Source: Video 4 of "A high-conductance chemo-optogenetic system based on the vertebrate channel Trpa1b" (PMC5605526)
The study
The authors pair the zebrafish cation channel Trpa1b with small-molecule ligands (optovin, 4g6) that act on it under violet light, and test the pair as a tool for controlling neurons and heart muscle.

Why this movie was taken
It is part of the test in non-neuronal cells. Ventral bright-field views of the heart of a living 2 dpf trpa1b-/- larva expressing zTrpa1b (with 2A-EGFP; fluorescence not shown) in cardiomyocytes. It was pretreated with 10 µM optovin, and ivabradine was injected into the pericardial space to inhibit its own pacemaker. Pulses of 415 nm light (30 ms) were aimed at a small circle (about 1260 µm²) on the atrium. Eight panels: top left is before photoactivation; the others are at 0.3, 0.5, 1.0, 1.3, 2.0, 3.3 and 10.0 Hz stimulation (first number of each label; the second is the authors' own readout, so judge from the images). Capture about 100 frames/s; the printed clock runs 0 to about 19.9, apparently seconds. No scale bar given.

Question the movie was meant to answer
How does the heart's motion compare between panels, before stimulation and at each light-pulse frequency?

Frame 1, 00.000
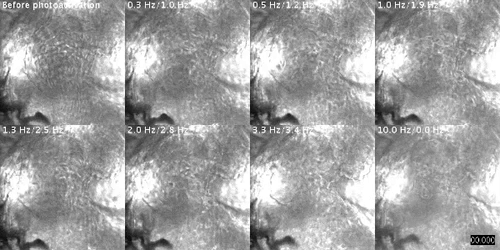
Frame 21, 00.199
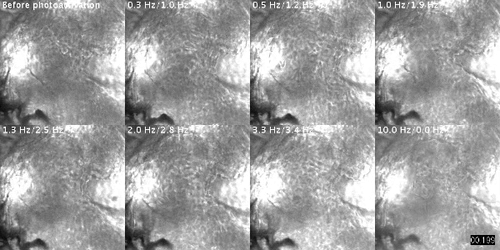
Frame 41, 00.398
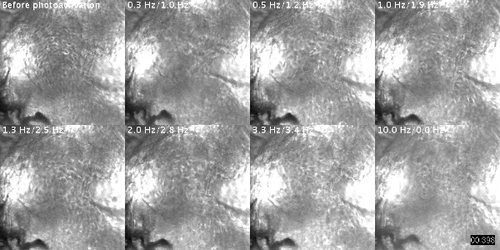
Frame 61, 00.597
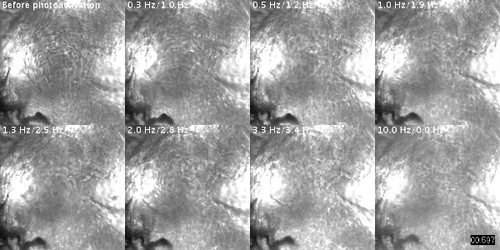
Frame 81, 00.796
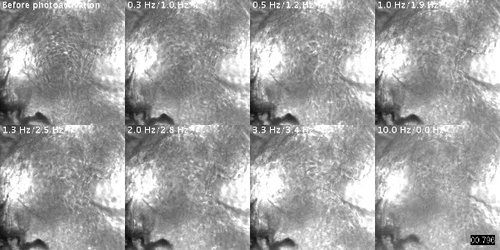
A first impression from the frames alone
Beat rate follows a straight line with flash rate, then saturates: about 1.5 extra beats per flash up to 1.3 Hz. Seen: mean rates from the notes are 0.47, 0.93, 1.24, 1.91 and 2.43 beats/s at 0, 0.3, 0.5, 1.0 and 1.3 Hz. A line of 0.47 + 1.5 x flash rate predicts about 0.92, 1.22, 1.97 and 2.42. The line fails above that: it predicts about 3.5 at 2.0 Hz, where 2.8 is measured, and far more than the 3.3 seen at 3.3 Hz. At 10 Hz beating is absent. Inference: the atrium may integrate light, with each 30 ms flash adding a fixed amount of lasting inward current through zTrpa1b that the pacemaker reads as a rate. Saturation and arrest would then be the upper part of one depolarisation curve. This is rate coding by mean light dose rather than pacing.

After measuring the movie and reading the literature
Flashes speed one heart without pacing it
In the one optovin-treated fish larva filmed, more frequent light flashes made the heart beat faster, roughly in a straight line up to about 1.2 flashes per second, but in the panels where it could be tested the beats did not keep step with the flashes.

What cannot be tested here comes first. There is one optovin larva on film, with no steady-light, shuffled-order or voltage record, so the mechanism stays an inference.

The reader's counts are right. Across 260 beats in seven panels the heart goes from 0.47 to 0.93, 1.25, 1.91, 2.43, 2.77 and 3.33 beats/s, and at 10 Hz it has no rhythm. Five of the seven rates lie near a line of about 1.6 beats per flash; then gain drops about fourfold. The line is approximate: local slopes run from 1.4 to 2.1, and one point misses a weighted line by four standard errors.

The violet flash leaks into the image, so each beat can be timed against the flashes. A paced heart corrects itself: after a late beat the next interval is short. The 4g6 heart in Video S5 does this at 1.0, 1.2, 2.0 and 2.5 Hz, with feedback slopes of -0.6 to -1.6, and thinning that movie to the main movie's frame rate does not change this. The optovin heart shows slopes of about zero at 1.0, 2.0 and 3.3 Hz and slides past the flashes through at least a full cycle. Simulation shows that correcting even 10% of the error per beat would have been seen at 1.0 and 3.3 Hz. At 1.3 Hz weak two-to-one coupling remains possible. At 0.3 and 0.5 Hz the test says little, because the 4g6 heart is unlocked there too; it also slips at 3.3 Hz. So the direct contrast between ligands rests on two matched rates, 1.0 and 2.0 Hz, in one larva each.

This supports the first half of the interpretation, a slowly summed light effect and not beat-by-beat pacing. Optovin current lasts 11.4 s in HEK cells, but 4g6 current lasts 7.1 s, a small gap for so different an outcome. The second half is weak: the 4g6 heart also tires near 3 Hz, so flattening may be the heart's own limit, and arrest may be the calcium overload the authors propose. If flashes were given in rising order, as Fig. 5b's time axis suggests, rate and accumulated dose cannot be separated.

Fig. 5b already plots these rates with a flat trpa1b-/- control, and the text already proposes slow channel closing, sustained influx, faster beating and tetany. Continuous light on a cation channel also speeds the fly heart, and cation channelrhodopsins stop the zebrafish heart. What I did not find in the paper is the rate-versus-flash relation and the missing lock; 'approximately twice as fast' holds only near 1 Hz. Steady light of equal mean dose, in random order, in several larvae would decide it.

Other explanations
1. Multi-beat capture (the paper's 'approximately twice'). For: ratio 1.96-2.00 and second-harmonic R 0.50 and 0.80 at 1.0 and 1.3 Hz. Against: not above shuffled intervals (p 0.19 and 0.70), slip and zero feedback at 1.0 Hz; ratios 2.86, 2.56, 1.42, 1.02 elsewhere. Weak coupling at 1.3 Hz not excluded. 0.12 overall.
2. Accumulated dose or elapsed time instead of flash rate. For: Fig. 5b's x axis is 'Time' with rising rates. Against: rates roughly steady inside clips. Cannot be separated here. 0.3 as a contributor.
3. Flattening is the heart's own ceiling. For: the 4g6 heart also falls short at 3.3 Hz (2.78 beats/s, slope +0.34, phase range 1.5), Fig. 5d falls at 5 Hz, contraction takes 0.07 to 0.36 of the cycle. Against: one heart each. 0.55 for the flattening.
4. Arrest is calcium overload or tetany (authors) rather than depolarisation block. Neither voltage nor calcium was recorded; undecided, about even.
5. Light or heat without the channel. Against: flat trpa1b-/- control with light and optovin, n = 7. 0.03.
6. Counting or sampling artefact. Against: two regions agree, thinning S5 to 25 Hz leaves its 1.0-2.5 Hz result unchanged (at 3.3 Hz it loses beats, 19 vs 26). 0.01.

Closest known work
PMC5605526 (source; passages, Figs 2, 4, 5 and supplement opened): nearest. Same rates plotted and same general mechanism hypothesised; left as new are the rate-versus-flash relation and the lack of beat-to-flash locking.
PMC4758921 (passages opened): ChR2.XXL in larval Drosophila heart; continuous blue light raised rate in 10 of 10 preparations. Same: tonic cation-channel light speeds a heart. Differs: no flash-frequency series or phase analysis in what I read.
PMC10435232 (passages opened): cation channelrhodopsins in zebrafish cardiomyocytes; 100 ms light arrests the heart, attributed to depolarisation. Same: the arrest end. Differs: no graded speeding with flash rate in what I read.
Openings only: PMC6426906 and PMC8975936 (Gs and Gq opsins raise beating rate), PMC3904216 (depolarisation block in ChR2 neurons).

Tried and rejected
Went against or weakened my reading: (a) locking strength R alone is a weak test; by bootstrap the S5 positive control itself reaches only p 0.02-0.07 at 1.0-2.5 Hz, so I replaced it with the feedback slope and a coupling simulation. (b) S5 is unlocked at 0.3, 0.5 and 3.3 Hz, so absence of locking there is not special to optovin. Its rates also rise at 0.3 and 0.5 Hz (0.60 to 0.71 to 0.79; 6-8 beats each), so some speeding may occur with 4g6. (c) S4 at 3.3 Hz has R 0.36, shuffle p 0.06-0.07, and a small early-late difference (3.40 vs 3.31, SE 0.03), not backed by the interval-phase test (p 0.15) or slope (0.00). (d) At 0.3 Hz beat interval depends on flash phase at nominal p 0.03, one of six tests, 19 beats, and R1 has p 0.06. (e) At 1.0 Hz phase wander exceeds shuffle (0.097 vs 0.031-0.081 s; lag-1 correlation 0.44): slow drift in rate or weak attraction. (f) At 0.5 Hz S5 slope is +1.17 on 8 beats, uninformative.
Artefacts: roughly 8 Hz flicker in the 1.3 Hz panel at 10.4-11.7 s lacks the flash-spot pattern and did not visibly change the rhythm; jumps at 4.4 s (2.0 Hz panel) and 16.3 s (10 Hz panel) treated as movement.

